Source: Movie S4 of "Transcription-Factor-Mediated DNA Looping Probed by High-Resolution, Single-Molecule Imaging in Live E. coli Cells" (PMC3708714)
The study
The authors label two chromosomal DNA sites in live E. coli with differently coloured fluorescent proteins and measure their separation, to study looping by the phage lambda repressor CI in wild-type and mutant operator strains.

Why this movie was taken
It is a typical long recording of strain λWT, which carries the wild-type 2.3-kb lambda segment from OR to OL and makes its own CI. TetR-EYFP binds three tetO sites beside OR; LacI-mCherry binds three lacO sites beside OL. Both come from a plasmid at low level, so not every site is labelled. Top left: EYFP, grey. Top right: mCherry, grey. Bottom, twice as large: overlay of EYFP (green) and mCherry (magenta), filtered and background-subtracted, on inverted brightfield showing the cells. Twelve consecutive 100 ms frames at real speed (10 per second), repeated 5 times, so jumps back to the start are not biological. Room temperature, agarose pad. Scale bar 2 µm in the overlay (4 µm in the small panels).

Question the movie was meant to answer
Where are the spots of the two colours relative to each other, and does this change over about a second?

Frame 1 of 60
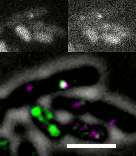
In these E. coli cells, the lambda repressor CI binds as dimers to the operators OR and OL, 2.3 kb apart on the chromosome. Other work shows that dimers pair into tetramers at each site, and that two tetramers can join as an octamer, closing the intervening DNA into a loop. The loop strengthens repression of the lytic promoters and helps CI regulate its own gene. TetR-EYFP marks DNA beside OR and LacI-mCherry marks DNA beside OL, so their separation reports how close the two ends are. The experiment asks whether that separation changes over about a second.

In the long upper cell, both reporters are bound at what is probably a single locus: their spots largely overlap, with mCherry displaced slightly along the cell, by about 0.1 µm or less. That fits a loop, but an unlooped, flexible, compacted segment could also bring its ends this close, so one frame cannot decide. A fainter mCherry spot nearer the other end has no EYFP partner; it may be a second chromosome copy with unoccupied tetO sites, or noise. The cells below contain more diffuse, unbound reporter, with EYFP especially abundant in the short one; its bright overlay patches are probably filtered background rather than operator sites.

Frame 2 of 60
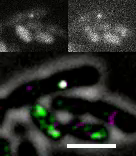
The OR and OL ends of the marked locus stay together over this 0.1 s. In the long upper cell, TetR-EYFP and LacI-mCherry now overlap almost completely, and the pair has barely moved along the cell. The apparent offset shrank by only some tens of nanometres, probably within the localisation error of such dim spots, so I would not read it as a loop closing. A CI-held loop would keep the ends close like this, but so could an unlooped segment caught in a compact state.

The fainter mCherry spot reappears in the same place, dimmer and still without EYFP. That makes pure noise less likely and modestly favours LacI-mCherry bound to a second copy of the locus.

In the short, EYFP-rich cell and its neighbour, the patches rearrange while the paired spot holds still. This fits unbound reporter, which can diffuse across much of a cell in 100 ms, plus photon noise accentuated by filtering.

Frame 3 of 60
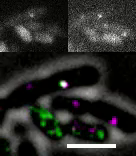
The OR and OL ends in the long upper cell remain together for a third frame. Their TetR-EYFP and LacI-mCherry spots still overlap, with mCherry again offset by well under 0.1 µm toward the nearer cell pole. The offset grew again but kept the direction seen earlier, so it more likely reflects localisation error on top of a steady orientation or imperfect colour alignment than a loop opening. In vitro, CI loops typically last seconds or longer, so a closed loop should show little change in 0.1 s. An unlooped but compact segment is still possible.

The fainter mCherry spot persists near its earlier position without EYFP, further supporting LacI-mCherry bound at a second locus.

In the neighbouring cell below, the elongated mCherry patch near one end is now compact. Toward the opposite end another returns, within about 0.1 µm of a patch present in the first frame, after nearly vanishing in the second. Neither has clear EYFP. LacI may occupy lacO there while tetO is empty, but transient nonspecific DNA binding or noise could look the same; only persistence would favour operator binding.

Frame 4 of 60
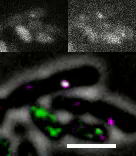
The OR and OL ends in the long upper cell stay together. TetR-EYFP now lies almost wholly within the LacI-mCherry spot, because both step toward the nearer pole but the EYFP centre moves further, by about 80 nm against roughly 30 nm for mCherry. The offset has thus narrowed, widened and narrowed again in four frames without the ends separating, which fits localisation error for a few dim molecules better than a loop opening and closing. It also weakens my earlier suggestion of a steady orientation or colour misalignment. A CI-held loop remains compatible, but does not exclude an unlooped, compact segment.

In the neighbouring cell, both mCherry spots recur without EYFP: one dimmer in place, the other still bright but about 0.1 µm further from the nearby end. Their persistence modestly favours LacI on lacO, with the shift small enough for chromosomal jiggling plus error. In the EYFP-rich cells, the patches rearrange again, as expected of unbound reporter.

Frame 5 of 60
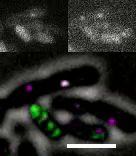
The OR and OL ends in the long upper cell stay together for a fifth frame, but the small residual offset has reversed: the LacI-mCherry fringe now lies on the side of TetR-EYFP away from the nearer pole. A fixed orientation or colour misalignment alone would not flip, so localisation error, perhaps with some tumbling of the locus, explains it better. The ends show no sustained separation, as expected if CI holds the loop, though a compact unlooped segment is not excluded.

The partnerless mCherry spot in this cell is now brighter and more compact in nearly the same place, and it stands out in the raw signal too. This is the best evidence so far for LacI bound at a second locus with its tetO sites empty. The brightening could be photon noise or extra LacI binding.

The neighbour's brighter mCherry spot also holds its position. In the EYFP-rich cells, by contrast, patches regroup over several tenths of a micrometre, again fitting unbound reporter and noise.

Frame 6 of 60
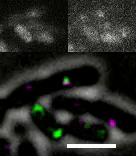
The chromosomal locus in the long upper cell jumps, carrying both OR and OL markers across the cell, away from the neighbouring cells, and slightly toward the nearer pole. TetR-EYFP moves about 0.1 µm and LacI-mCherry somewhat less, so the two still overlap at one edge but show their widest offset so far, nearly 0.1 µm in the filtered overlay and mainly across the cell. In the raw signal the gap exceeds its usual value by only some tens of nanometres. The shared step is what two markers on one jiggling piece of chromosome should do. A free 2.3-kb segment, about 0.8 µm of DNA if fully stretched, could fluctuate this far apart, but both spots are also at their dimmest so far, and localisation error or tumbling of a CI-held loop could widen the gap equally well.

The partnerless mCherry spot in this cell dims but keeps its place, so its brightening last frame was probably photon noise rather than added LacI, and drift of the whole cell is unlikely. The neighbour's brighter mCherry spot also holds, as expected for bound LacI. In the short cell, EYFP patches regroup toward the two ends, again fitting unbound reporter and noise.

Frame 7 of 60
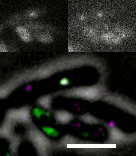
The OR and OL ends in the long upper cell are back together, so last frame's 0.1 µm separation did not last. TetR-EYFP and LacI-mCherry now form one compact, almost fully overlapping spot, with just a trace of mCherry at its edge. A CI-held loop would be unlikely to open and re-form within about 0.2 s, given the lifetimes of seconds or longer seen in vitro. The brief offset was therefore more likely localisation error around a closed loop, or else a free segment whose ends fluctuated apart and came back. The first seems simpler, but this record cannot exclude the second.

The two markers together sit some tens of nanometres further from the nearer pole, consistent with local chromosomal jiggling plus error.

The partnerless mCherry spot brightens again in place, supporting photon noise on bound LacI. The neighbour's brighter mCherry spot also stays put, while EYFP in the short cell regroups as before.

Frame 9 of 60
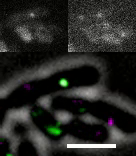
The OR and OL ends in the long upper cell stay together through this 0.2 s, so close pairing has now held for three frames since the single 0.1 µm offset. LacI-mCherry briefly leaves a thin fringe on the side away from the nearer pole, then falls wholly within the TetR-EYFP spot. Part of that containment is brightness: TetR-EYFP has recovered, while the paired LacI-mCherry is about a third weaker than at the start. The centres nevertheless lie within about 20 nm. This fits localisation error around a CI-held loop, although a free segment could still pass through compact states. Both markers shift together by roughly 50 nm, as expected if they ride on one jiggling piece of chromosome.

The partnerless mCherry spot dims and moves slightly less than 0.1 µm, while the neighbour's brighter one dims and recovers near its old position, both compatible with bound LacI. By contrast, an mCherry patch in the EYFP-rich cell below flares in one frame and is nearly gone in the next, probably unbound reporter or noise. The neighbour's fainter mCherry spot has broken into weak fragments, which weakens my earlier suggestion that it marks lacO.

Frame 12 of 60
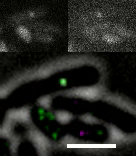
The OR and OL ends in the long upper cell stay together to the end of the 1.2 s record. LacI-mCherry wanders around TetR-EYFP by only some tens of nanometres, first toward the nearer pole, then across the cell. Apart from the single 0.1 µm offset, the ends never clearly separated, which fits a lasting CI-held loop, though one locus over about a second cannot exclude a compact unlooped segment.

The marked OR site gives less EYFP signal in the last frame, by about a third. Bleaching, blinking or loss of a TetR dimer could each dim so few molecules without any change in looping.

The partnerless mCherry spot in this cell brightens once more, then vanishes for two frames, while the neighbour's brighter spot disappears only in the last. Such sudden losses suggest one or a few LacI-mCherry molecules bleaching, blinking or unbinding. The neighbour's fainter spot recurs weakly near its old place, so lacO binding remains possible there.

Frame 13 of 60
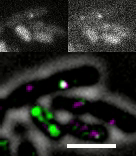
The cells have not recovered their signal: the recording has returned to its first moment, so the sudden return of reporter and of the partnerless LacI-mCherry spot is replay, not rebinding or synthesis.

The jump does set start against end. Over about 1.2 s, diffuse TetR-EYFP and LacI-mCherry faded across most cells, including the EYFP-rich short one, where EYFP lost about a third and mCherry about half. Such shared loss points to photobleaching. The LacI-mCherry paired at OL faded in step, gradually losing about 40%, so bleaching probably explains it. TetR-EYFP at OR did not follow the diffuse pool: it was still at its starting level one frame before the end and then dropped at once, so a single bleaching, blinking or unbinding event fits better there. The vanished mCherry spots could be either.

The OR and OL ends are close at both times, their centres within about 0.1 µm. The locus itself ended only about 0.1 µm from where it began, mostly across the cell, as expected of chromosomal DNA confined in the nucleoid, plus localisation error. The ends thus stayed paired as the locus jiggled, compatible with a CI-held loop but not proof of one.

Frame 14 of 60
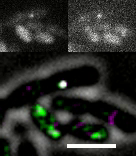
The cells are replaying their second moment, so the paired OR and OL ends give no independent evidence of a lasting loop. TetR-EYFP and LacI-mCherry again move from a slight offset to almost complete overlap within 0.1 s, a change of tens of nanometres that localisation error can explain whether or not CI holds the segment closed.

The replay does contrast bound with free reporter. The paired spot stays compact and in place, whereas EYFP in the two cells richest in reporter regroups over several tenths of a micrometre, as expected if most of it diffuses freely and photon noise adds to the pattern.

In the neighbouring cell, one mCherry patch almost disappears while the other stretches. Such flicker fits dim LacI at lacO, but also brief nonspecific binding or noise.

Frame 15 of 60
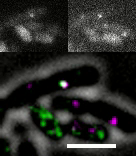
The cells replay their third moment, so the OR and OL ends add no new evidence: TetR-EYFP and LacI-mCherry separate again by well under 0.1 µm along the cell. Localisation error and jiggling of a CI-held loop are enough to explain this, and an unlooped, compact segment is still possible.

The layout of the LacI-mCherry spots is more informative. The neighbouring cell shows two compact spots about 1.7 µm apart, and the long upper cell shows its paired spot plus a dim partnerless one about 1.4 µm away. Growing E. coli commonly carry two segregated copies of a locus at such distances, so each cell may hold two sister copies. With so little reporter, some tetO arrays would stay empty, leaving LacI without EYFP and those copies unable to report looping. This remains a guess, because the dim spots flicker and noise or nonspecific binding could still produce some of them.

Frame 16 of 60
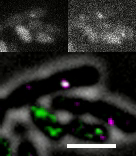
The cells replay their fourth moment, so the OR and OL ends again come into near-complete overlap without adding evidence for a lasting loop. Both markers step toward the nearer pole, TetR-EYFP at OR by about 80 nm and LacI-mCherry at OL by about 30 nm, so the locus itself probably jiggles that way. In the raw signal TetR-EYFP dims by about a fifth but stays compact and well above the cell's unbound reporter, while LacI-mCherry at OL becomes less sharp. With so few photons, especially in the blurred mCherry spot, the difference of some 50 nm between the two steps need not mean that OR moved relative to OL. A CI-held loop and a compact unlooped segment remain equally able to give this overlap.

In the neighbouring cell, the brighter LacI-mCherry spot shifts by about 0.1 µm while the fainter one dims almost in place. Other work finds that E. coli loci jiggle by several tens of nanometres in 0.1 s, so DNA motion plus localisation error could account for this step without LacI leaving lacO.

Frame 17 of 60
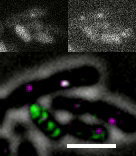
The cells replay their fifth moment, so the OR and OL ends add no new evidence. LacI-mCherry again lies some tens of nanometres from TetR-EYFP, on the side away from the nearer pole, which suits localisation error around a CI-held loop or a compact unlooped segment.

The other LacI-mCherry spots show how bound reporter should behave. The long cell's partnerless spot and both of the neighbour's shift by about 0.1 µm or less, as expected of LacI carried on jiggling chromosome. In the EYFP-rich cell below, the mCherry patch lies about 0.3 µm from the previous one, too far for typical locus motion in 0.1 s, so unbound reporter or noise is likelier there.

A faint EYFP fleck now sits beside the neighbour's weaker mCherry spot. TetR may briefly mark OR there, but similar flecks appear elsewhere, and noise is at least as likely.

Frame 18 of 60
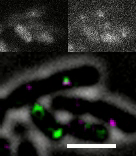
The cells replay their sixth moment, so the 0.1 µm offset between the OR and OL ends is the same single event, not a second separation. The two ends move in the same direction here: TetR-EYFP shifts about 0.1 µm across the long cell and LacI-mCherry follows less far, and both also step toward the nearer pole. Jiggling of the chromosome carries both markers together in this way, so most of the movement belongs to the whole locus. Only the remaining difference, some tens of nanometres, needs a change in relative position or separate localisation errors. Both markers are dim and LacI-mCherry is broad in the raw signal, which favours error around a CI-held loop, though brief fluctuation of a free segment remains possible.

The EYFP fleck beside the neighbour's weaker mCherry spot is gone, so it was probably noise rather than TetR at OR. In the short cell, EYFP patches gather at the ends, yet the raw signal still fills the cell; filtering, not reporter leaving the middle, probably creates that gap.

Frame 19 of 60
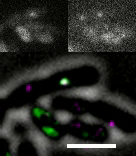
The cells replay their seventh moment, so the return of the OR and OL ends to near-complete overlap is not a second event, but how they come together is informative. Along the long cell, TetR-EYFP and LacI-mCherry both shift slightly under 0.1 µm away from the nearer pole, as expected of markers on one piece of chromosome. Across the cell, TetR-EYFP steps back by about 35 nm while LacI-mCherry moves little, which closes the gap. The partnerless LacI-mCherry spot hardly shifts, so drift of the whole cell is an unlikely cause of the shared step, though localisation error could contribute.

Both paired markers are also brighter in the raw signal than in the previous frame, and LacI-mCherry is more compact, so their centres are better defined. This modestly supports the view that the earlier offset was partly localisation error around a CI-held loop. Brightness alone does not set the overlap, however: in the first moment both markers were bright and still lay about 60 nm apart. A locus moving more during the previous exposure could also have blurred its signal, and a free segment contracting by chance remains possible.

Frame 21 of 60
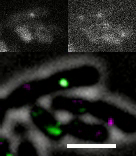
The cells replay their eighth and ninth moments, so the OR and OL ends are not showing a new spell of pairing. TetR-EYFP briefly weakens and then becomes much more compact, with LacI-mCherry inside it. Changing brightness in so few molecules can shift a fitted centre without OR moving relative to OL, so a CI-held loop and a compact unlooped segment both still fit.

The neighbour's stronger LacI-mCherry spot dims, then recovers within 0.1 s about 0.1 µm from its old place. Bleaching cannot reverse, and unbinding followed by rebinding at the same site is unlikely so soon, so photon noise or blinking of bound LacI is the better explanation.

An EYFP fleck recurs near the neighbour's weak mCherry fragments but lies about 0.35 µm away, rather far for two ends of 2.3 kb of compacted DNA, so noise or unbound TetR seems likelier. The EYFP-rich cell's mCherry patch had a weaker precursor about 0.2 µm away, but its near-loss after one bright frame still argues against stable binding.

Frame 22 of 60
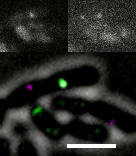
The cells replay their tenth moment, so the OR and OL ends show the same continued pairing. TetR-EYFP stretches away from the nearer pole while LacI-mCherry stays inside its poleward side, leaving their centres only some tens of nanometres apart. With so few fluorophores, noise can distort a spot this way, so a CI-held loop and a compact unlooped segment both still fit.

The partnerless LacI-mCherry spot sharpens and steps about 0.1 µm toward the pair, which does not share the step. This suits a second locus jiggling independently, plus localisation error.

In the short cell, the main EYFP patch switches ends, about 1 µm in 0.1 s, far too fast for a chromosomal site. Free TetR can diffuse that far, but raw signal still fills the cell, so the filter probably exaggerates a modest fluctuation. The EYFP-rich cell below loses its mCherry patch as an EYFP fleck appears nearby; without overlap in time, they do not show a marked OR–OL pair.

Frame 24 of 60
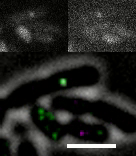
The cells replay their last two moments, so the continued pairing of OR and OL is not new evidence, but the way signal is lost suggests very few reporters per site. TetR-EYFP stays bright for 0.1 s and then drops by about a third within one frame, while free EYFP in the short cell does not fall. A single bleaching, blinking or unbinding event among a few fluorophores fits this better than gradual shared fading, and since EYFP here dimmed and recovered twice before, blinking or photon noise is also plausible. LacI-mCherry remains beside it, so OL is still marked near OR, as a CI-held loop or a compact segment would allow.

The partnerless mCherry spot disappears first and the neighbour's brighter one 0.1 s later, while the paired mCherry persists. Such separate losses argue against a shared focus change. In the EYFP-rich cell below, a new mCherry patch lies about 0.8 µm from an EYFP fleck, too far for a likely OR–OL pair.

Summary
In E. coli, CI dimers bind OR and OL, and other work shows that two tetramers can join as an octamer, looping the 2.3 kb between them. TetR-EYFP beside OR and LacI-mCherry beside OL report how close the two ends are. In the long upper cell, both markers sat at one probable locus throughout the 1.2 s record. Their centres stayed within about 60 nm, except at about 0.5 s, when the whole locus stepped across the cell, both markers moving the same way, and they lay nearly 0.1 µm apart in the overlay before rejoining by 0.6 s. The locus jiggled and ended about 0.1 µm from its start. Paired LacI-mCherry faded gradually by about 40%. LacI-mCherry spots without EYFP recurred in this cell and its neighbour; the brighter ones lasted until about 0.9–1.1 s, then disappeared, probably through bleaching, blinking or unbinding. Diffuse reporter faded, consistent with photobleaching, while EYFP patches in the short cell regrouped, fitting unbound TetR and noise. Everything after 1.2 s (frames 13–60) is replay, so these are one set of observations.

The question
The movie answers partly. In the one clearly paired locus, the OR and OL markers overlap almost completely or lie well under 0.1 µm apart, and this changes little over a second (frames 1–5 and 7–12). Frame 6 alone shows a wider offset, gone by frame 7; in the raw signal it exceeds the usual offset by only some tens of nanometres, and its replay in frame 18 is not independent. The residual offset also reverses direction, as localisation error would make it do. Steady closeness fits a lasting CI-held loop, but does not prove one. In the study's recordings of λΔOL, which lacks OL and so cannot form the OR–OL loop, one bright pair stays just as close (about 40 nm on average, never above about 80 nm), while another averages about 0.11 µm and varies more. Distinguishing the states therefore needs separations from many loci, compared across strains.

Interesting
First, a partnerless LacI-mCherry spot lies about 1.4 µm from the pair, and the neighbour has two such spots about 1.7 µm apart. They could be segregated sister loci with empty tetO sites; I am moderately confident for the brighter spots. A third, independent label near the locus, or more TetR, would test this.

Second, the ratio of reporters differs between cells: the short cell is rich in EYFP, its neighbour relatively richer in mCherry. Although one plasmid encodes both, synthesis, maturation or bleaching may vary separately. The difference is clear, its cause uncertain; autofluorescence could contribute. Reporter-free controls and two-colour measurements across many cells would help.

Third, the paired EYFP signal held its starting level until about 1.1 s and then dropped by about a third within one frame, although it had also dimmed and recovered before, and mCherry spots vanished at different times. This suggests one or a few molecules per site, but confidence is low in such noise. Longer records, step counting and varied illumination could separate bleaching and blinking from unbinding.

